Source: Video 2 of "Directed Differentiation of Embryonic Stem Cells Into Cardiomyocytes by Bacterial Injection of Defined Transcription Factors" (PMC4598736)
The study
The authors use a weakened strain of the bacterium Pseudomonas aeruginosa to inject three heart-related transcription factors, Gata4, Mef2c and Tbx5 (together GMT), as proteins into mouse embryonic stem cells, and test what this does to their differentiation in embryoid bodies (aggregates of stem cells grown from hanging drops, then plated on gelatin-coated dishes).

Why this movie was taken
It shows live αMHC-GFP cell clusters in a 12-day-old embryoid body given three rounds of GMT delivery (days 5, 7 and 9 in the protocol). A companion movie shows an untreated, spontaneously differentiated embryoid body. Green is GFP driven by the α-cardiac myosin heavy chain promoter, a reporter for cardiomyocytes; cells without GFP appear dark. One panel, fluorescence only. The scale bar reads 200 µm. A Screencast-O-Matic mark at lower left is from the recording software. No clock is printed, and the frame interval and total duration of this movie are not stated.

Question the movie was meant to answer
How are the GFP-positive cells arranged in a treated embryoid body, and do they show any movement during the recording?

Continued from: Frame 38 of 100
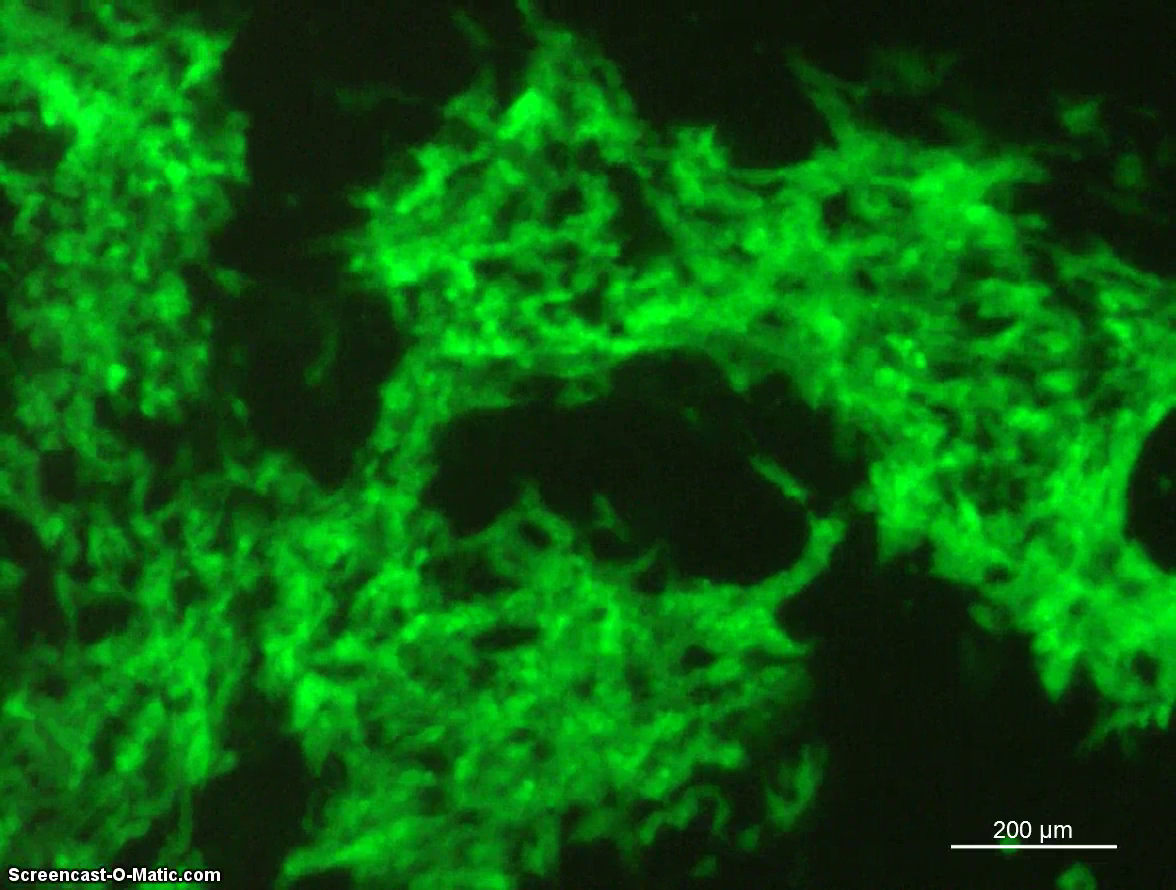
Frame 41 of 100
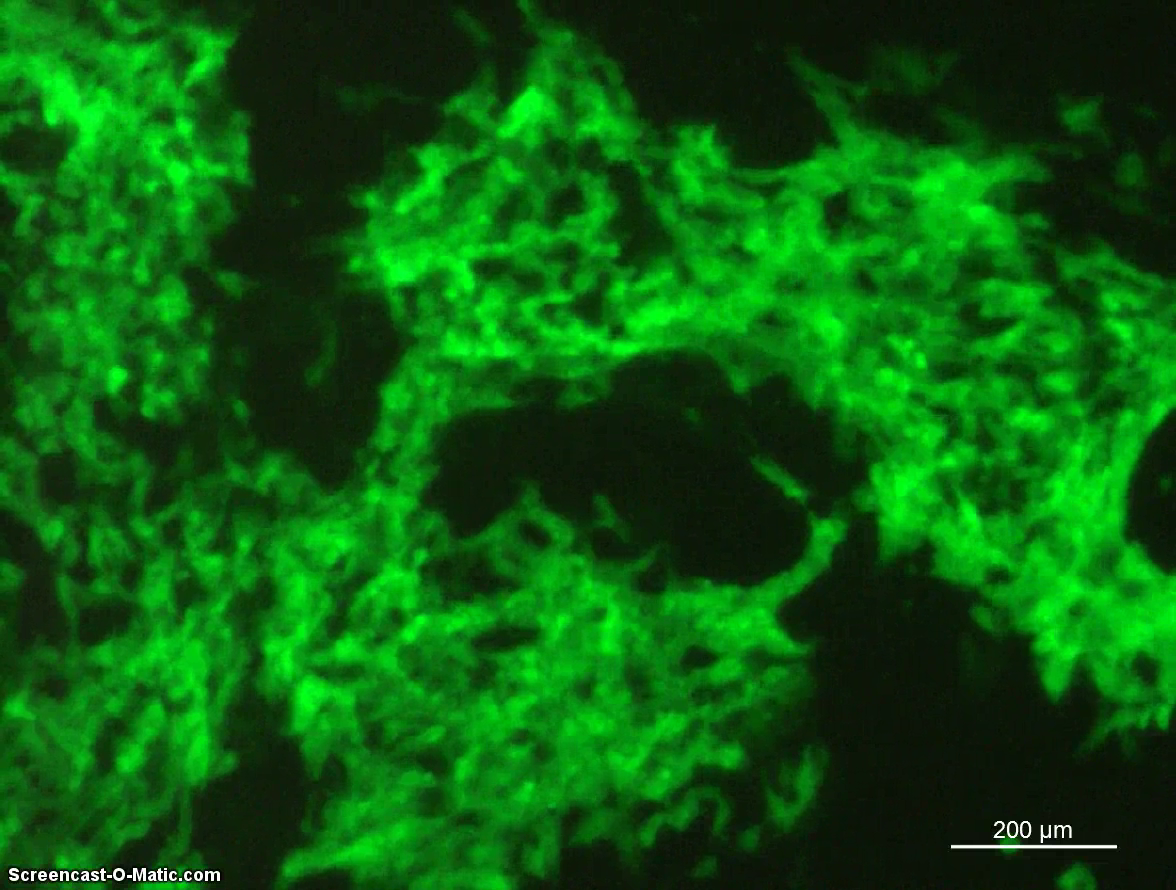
The contraction passes from the far sheet to the rest of the network, which then relaxes: at frames 39 and 40 the far sheet has recoiled to within about 1 µm of rest, while the sheet beside the central gap reaches its greatest shortening. Its lower part is pulled up by about 6 µm, the cells on its smooth margin move about 5 µm, and its very bright cells shift about 3 µm. By frame 41 nearly all of the network is back at rest, with only the smooth margin still recovering.

One sheet relaxing while another is still shortening shows that this is a travelling contraction and not one simultaneous jerk of the dish. The same order appeared in the first beat. Conduction through gap junctions would explain it, and a longer delay between excitation and shortening in the later sheet would too. The curved strand is stretched between the two timings: its tip moves about 1.5 µm away from the sheet it nearly meets, so the faint bridge there is being pulled.

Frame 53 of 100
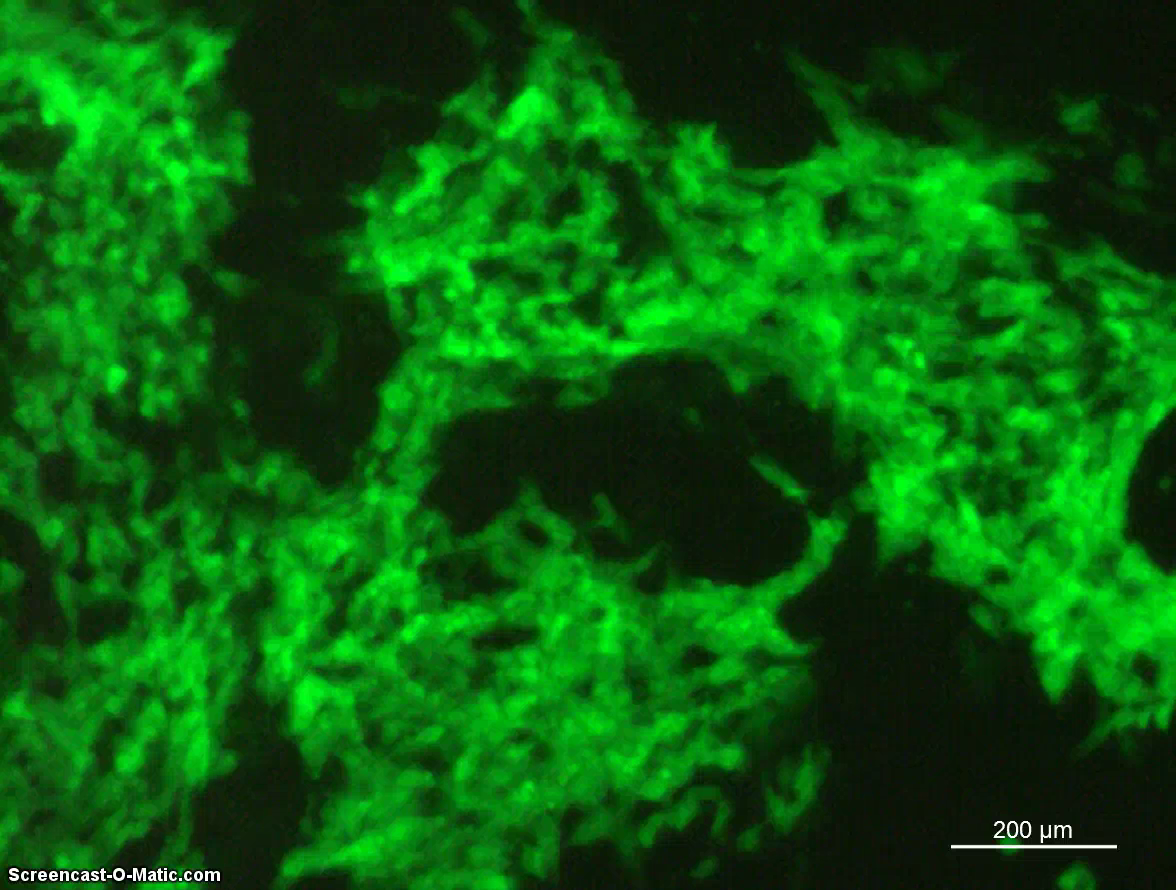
The αMHC-GFP network rests through frame 49 and then starts its fourth beat, again in the sheet across the gap. From frame 50 to frame 53 the upper part of that sheet is drawn in by about 2 µm and its lower part by slightly less, while the sheets around the central gap have moved 0.6 µm or less. This is the early phase of contraction, as at frames 19 and 20.

Beats have now begun at about frames 5, 19, 36 and 50, that is, every 14 to 17 frames, and the variation is no larger than the uncertainty from images held for two or three frames. Such regularity points to one dominant pacemaker region that the rest of the tissue follows, because independent pacemakers would drift out of step. In another study, purified mouse embryonic stem cell-derived cardiomyocytes beat about 43 times a minute [PMC4575154], but the rate here is unknown without the frame interval.

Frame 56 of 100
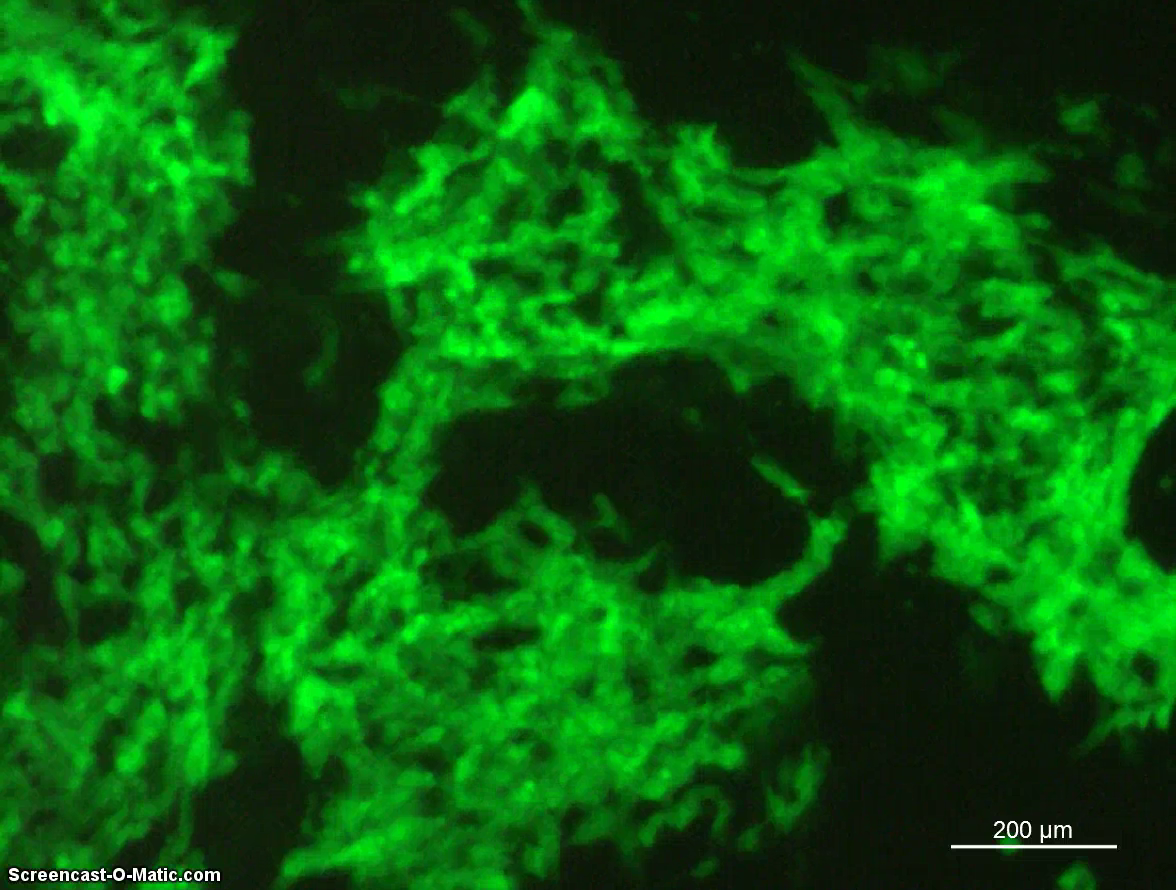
The cardiomyocyte network contracts as a whole at frames 54 and 55 and has largely relaxed by frame 56. The shortening that had begun in the far sheet now involves every sheet, with typical cells displaced about 2 to 4 µm. The margin of the upper sheet is pulled about 5 µm inward, the bottom sheet draws upward, and the lower part of the sheet beside the central gap moves about 7 µm. At frame 56 only this last sheet is still noticeably short of its resting position.

The narrow, dim gap between the curved strand and the neighbouring sheet is where the two pulls meet. The strand's tip moves about 2 µm away from that sheet, toward the tissue it grows from, while the faint αMHC-GFP bridge hardly shifts. The bridge therefore stretches slightly with the beat, so tension may cross it. Whether current also crosses it through gap junctions cannot be seen, because the two sides are also joined by the long way round the gap.

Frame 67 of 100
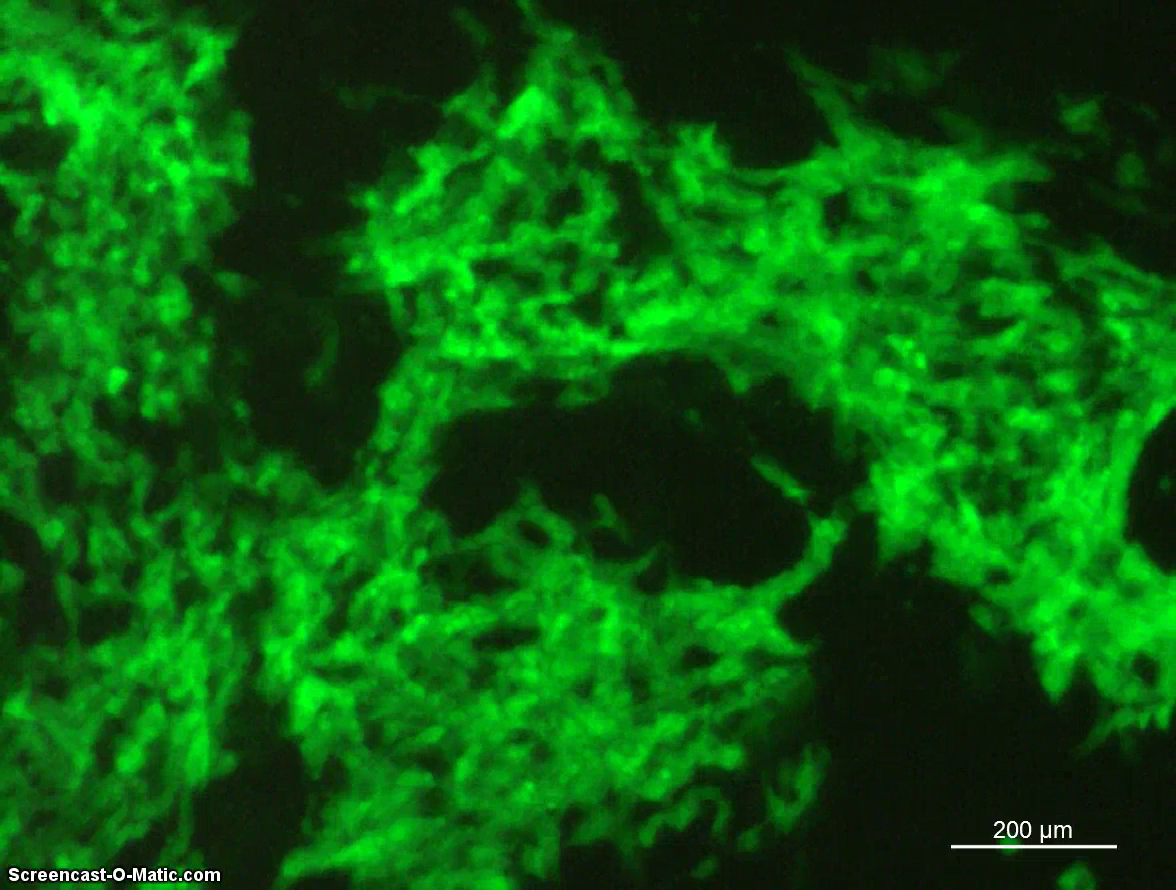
The αMHC-GFP network finishes relaxing and then rests from frame 56 to frame 67. The sheet beside the central gap holds a residual displacement of about 1 µm through frame 58, more along its smooth margin, and reaches its resting position by frame 59. From then on no sheet moves by more than about 0.2 µm, and the curved strand and the faint bridge are slack again.

As after the second beat, this sheet is the last to recover, so slow relaxation or late activation is a stable property of the region and not a chance event. The quiet stretch that follows is the interval between beats: in cardiomyocytes generally, calcium stores refill and the pacemaker potential rises again. Each sheet returns to the place it held before the earlier beats, with no sign of slow creep or detachment.

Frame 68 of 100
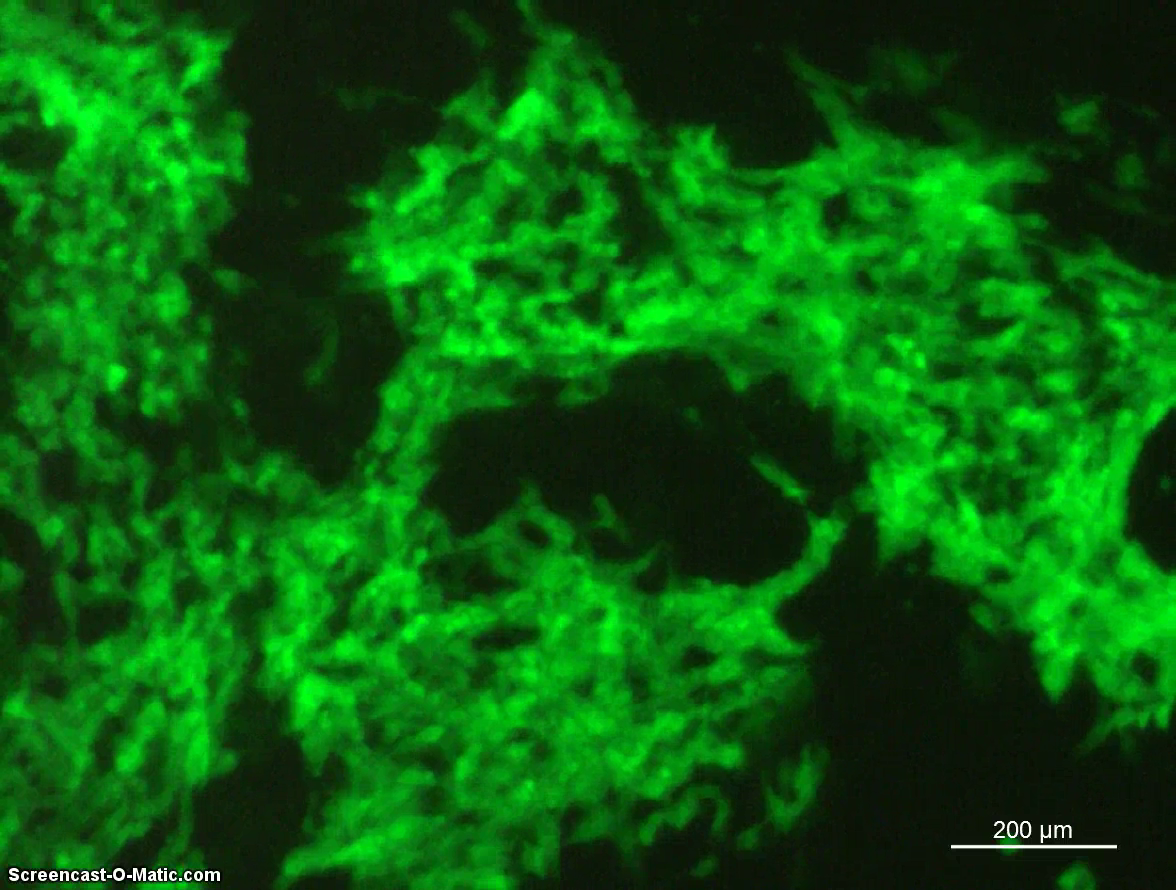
The fifth beat starts between these two consecutive frames, and the sheet across the gap from the central network contracts strongly. Its free edge draws back about 7 µm, its brightest small cell moves about 3 µm toward the interior, and cells near its upper part shift by up to about 9 µm. The faint, slender cell within the gap and the column opposite move less than 1 µm, so stage drift does not explain the change. Uneven, converging displacement is what firing cells would produce if rising calcium shortened their sarcomeres and dragged anchored neighbours.

The central network has begun to move as well, but by less: roughly 2 µm in the upper sheet and 1 µm in the bottom sheet and the one beside the central gap. The pattern closely repeats frame 36, when the third beat was caught at the same stage. It fits a pacemaker region in or next to the far sheet, with coupled neighbours following slightly later.

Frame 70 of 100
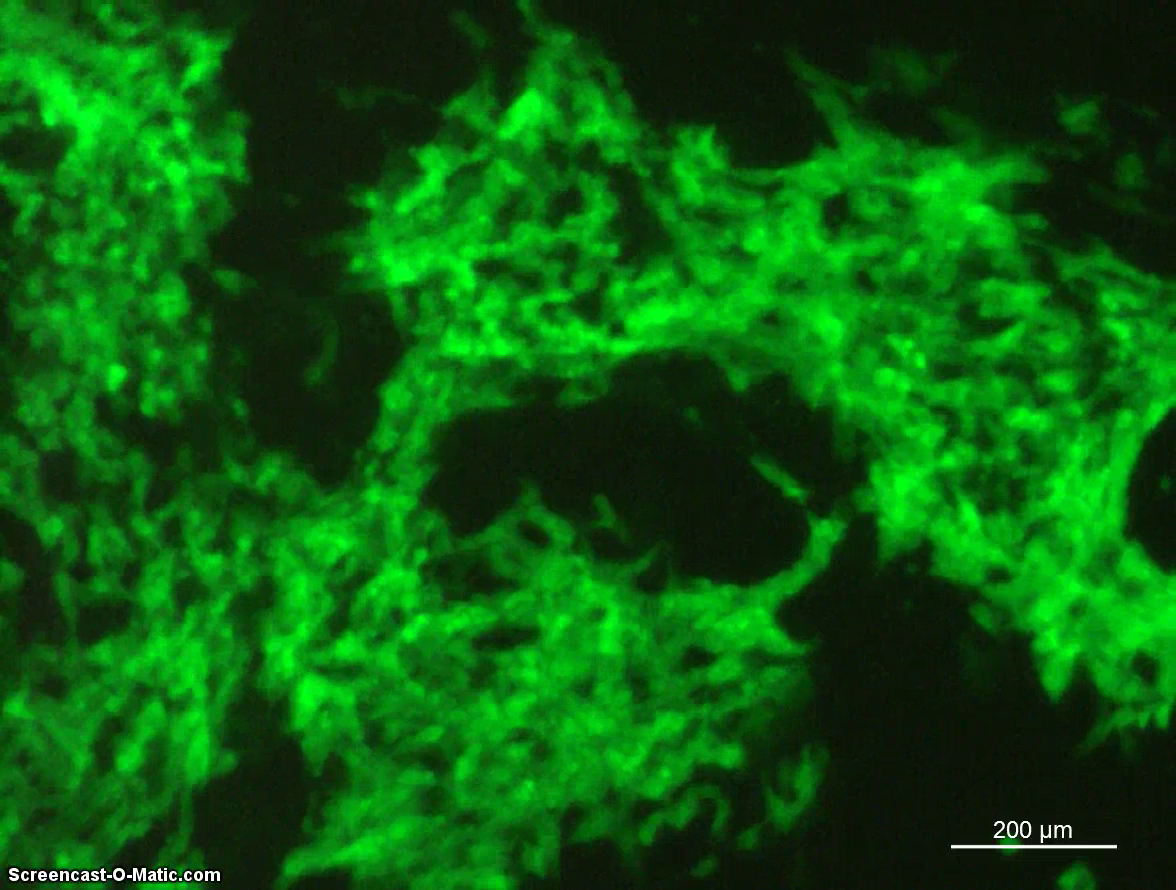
The sheet across the gap stays contracted from frame 68 to frame 70. Its free edge, brightest small cell and upper cells all keep the displacement they had at frame 68, and the smaller shifts of the sheets around the central gap are also unchanged.

In cardiomyocytes generally, tension persists until calcium is pumped back into its stores and cross-bridges release, so a brief plateau would be normal. Here, though, the three frames are so alike that they probably show one camera image held by the screen recording. They therefore confirm the position of the tissue early in the fifth beat but say nothing about how long it stayed short, and the lack of recoil is not evidence against a twitch.

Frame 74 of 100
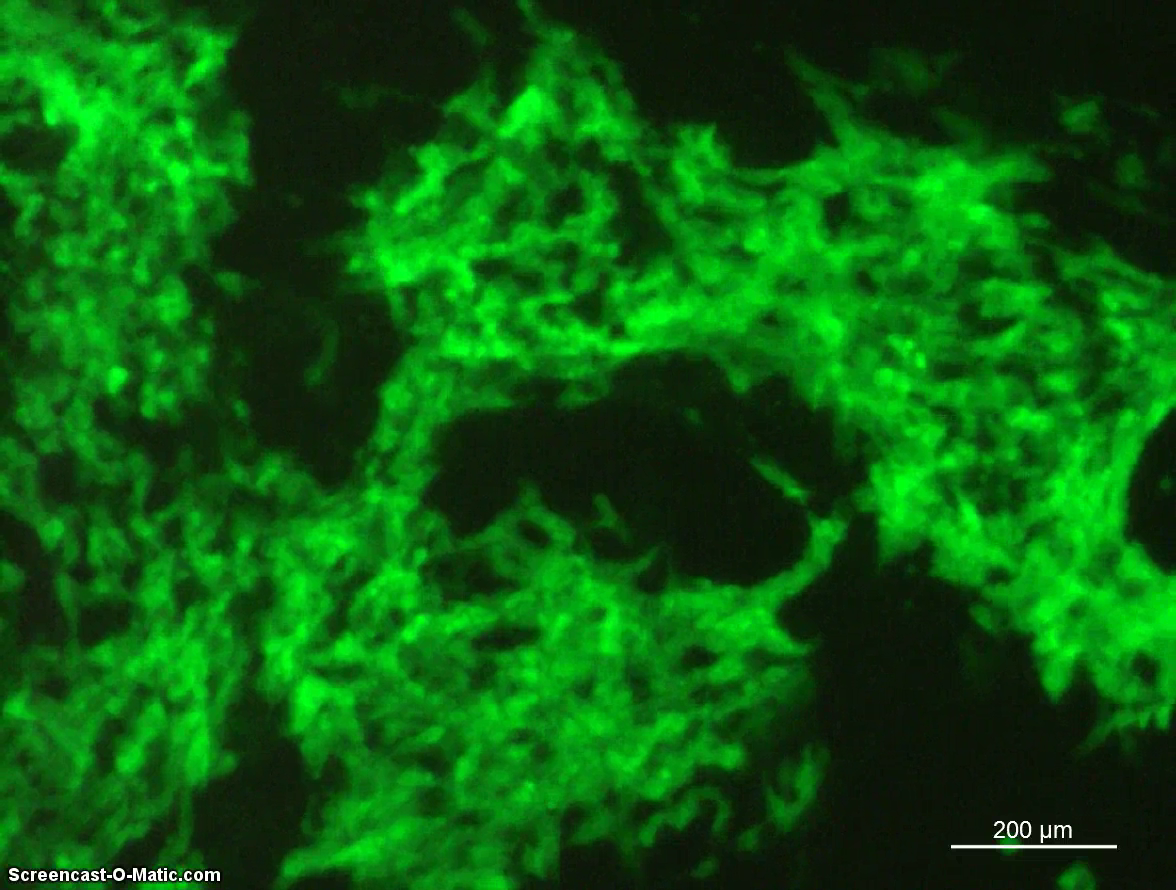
The fifth beat crosses the network and ends between frames 70 and 74. At frames 71 to 73 the sheet across the gap has recoiled to about 1 µm from rest, its free edge back out in the gap, while the sheet beside the central gap is now fully contracted: its lower part is pulled about 6 µm, its smooth margin 4 to 5 µm, and its very bright cells about 3 µm. By frame 74 the sheets are almost everywhere at rest.

The sequence of far sheet first and this sheet later matches the first and third beats. A consistent order across beats is what a fixed pacemaker region and a fixed conduction path would give, and it argues against separate sheets firing on their own. The coupling need not run only through αMHC-GFP cells. In other preparations, non-muscle cells coupled to cardiomyocytes by gap junctions alter conduction [PMC7113375], so unlabelled cells in the gaps could contribute, but that is a guess here.

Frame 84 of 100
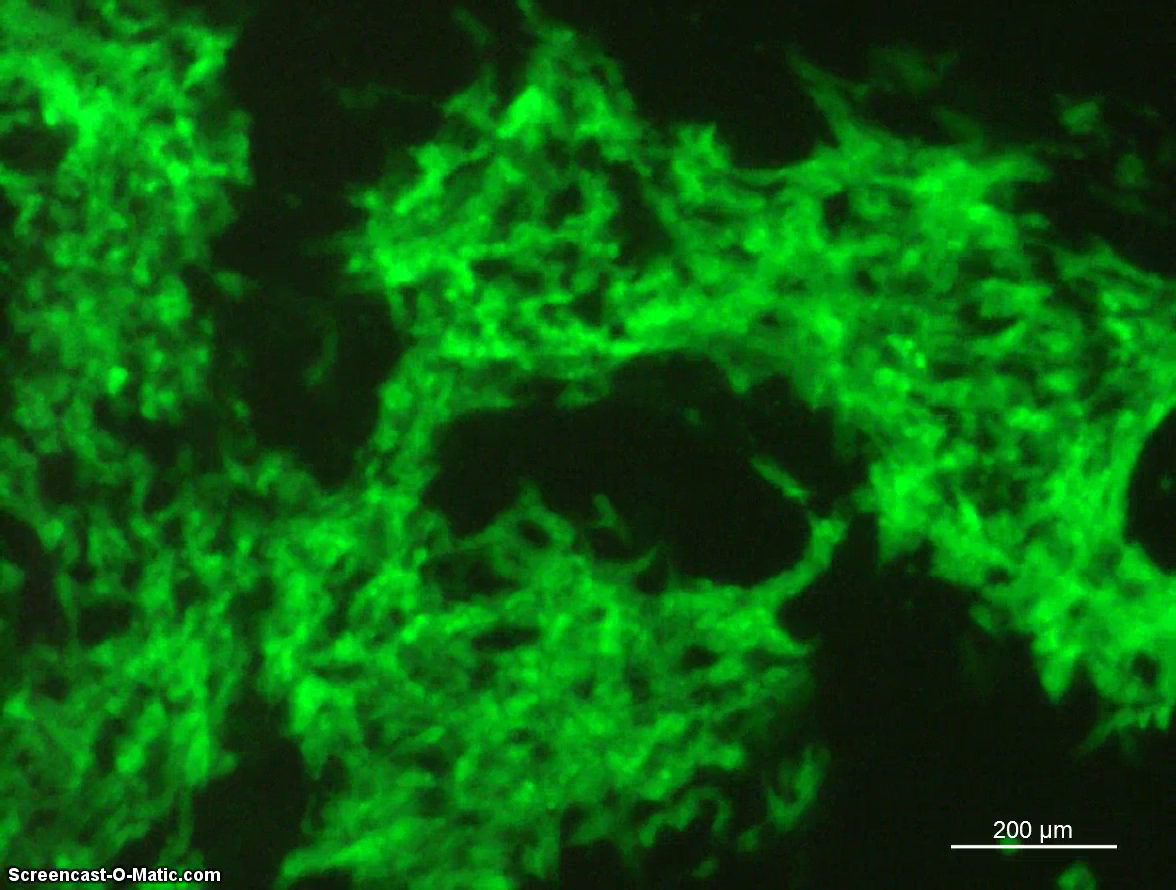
The αMHC-GFP network rests from frame 74 to frame 82, and at frames 83 and 84 the sheet across the gap probably starts its next contraction. The upper part of that sheet shifts by about 0.7 µm, the lower part by 0.3 µm, and the sheets around the central gap do not move. The displacement is small, but it exceeds the resting variation there, is in the same part of the sheet, and has the same direction as the onset at frames 19 and 50.

It comes about 15 frames after the fifth beat began, within the range of the earlier intervals. The rhythm is therefore steady, which suggests regular pacemaking rather than the erratic firing of weakly coupled cells. Between beats, the cluster of very bright cells, the smooth margin and the curved strand hold their resting places.

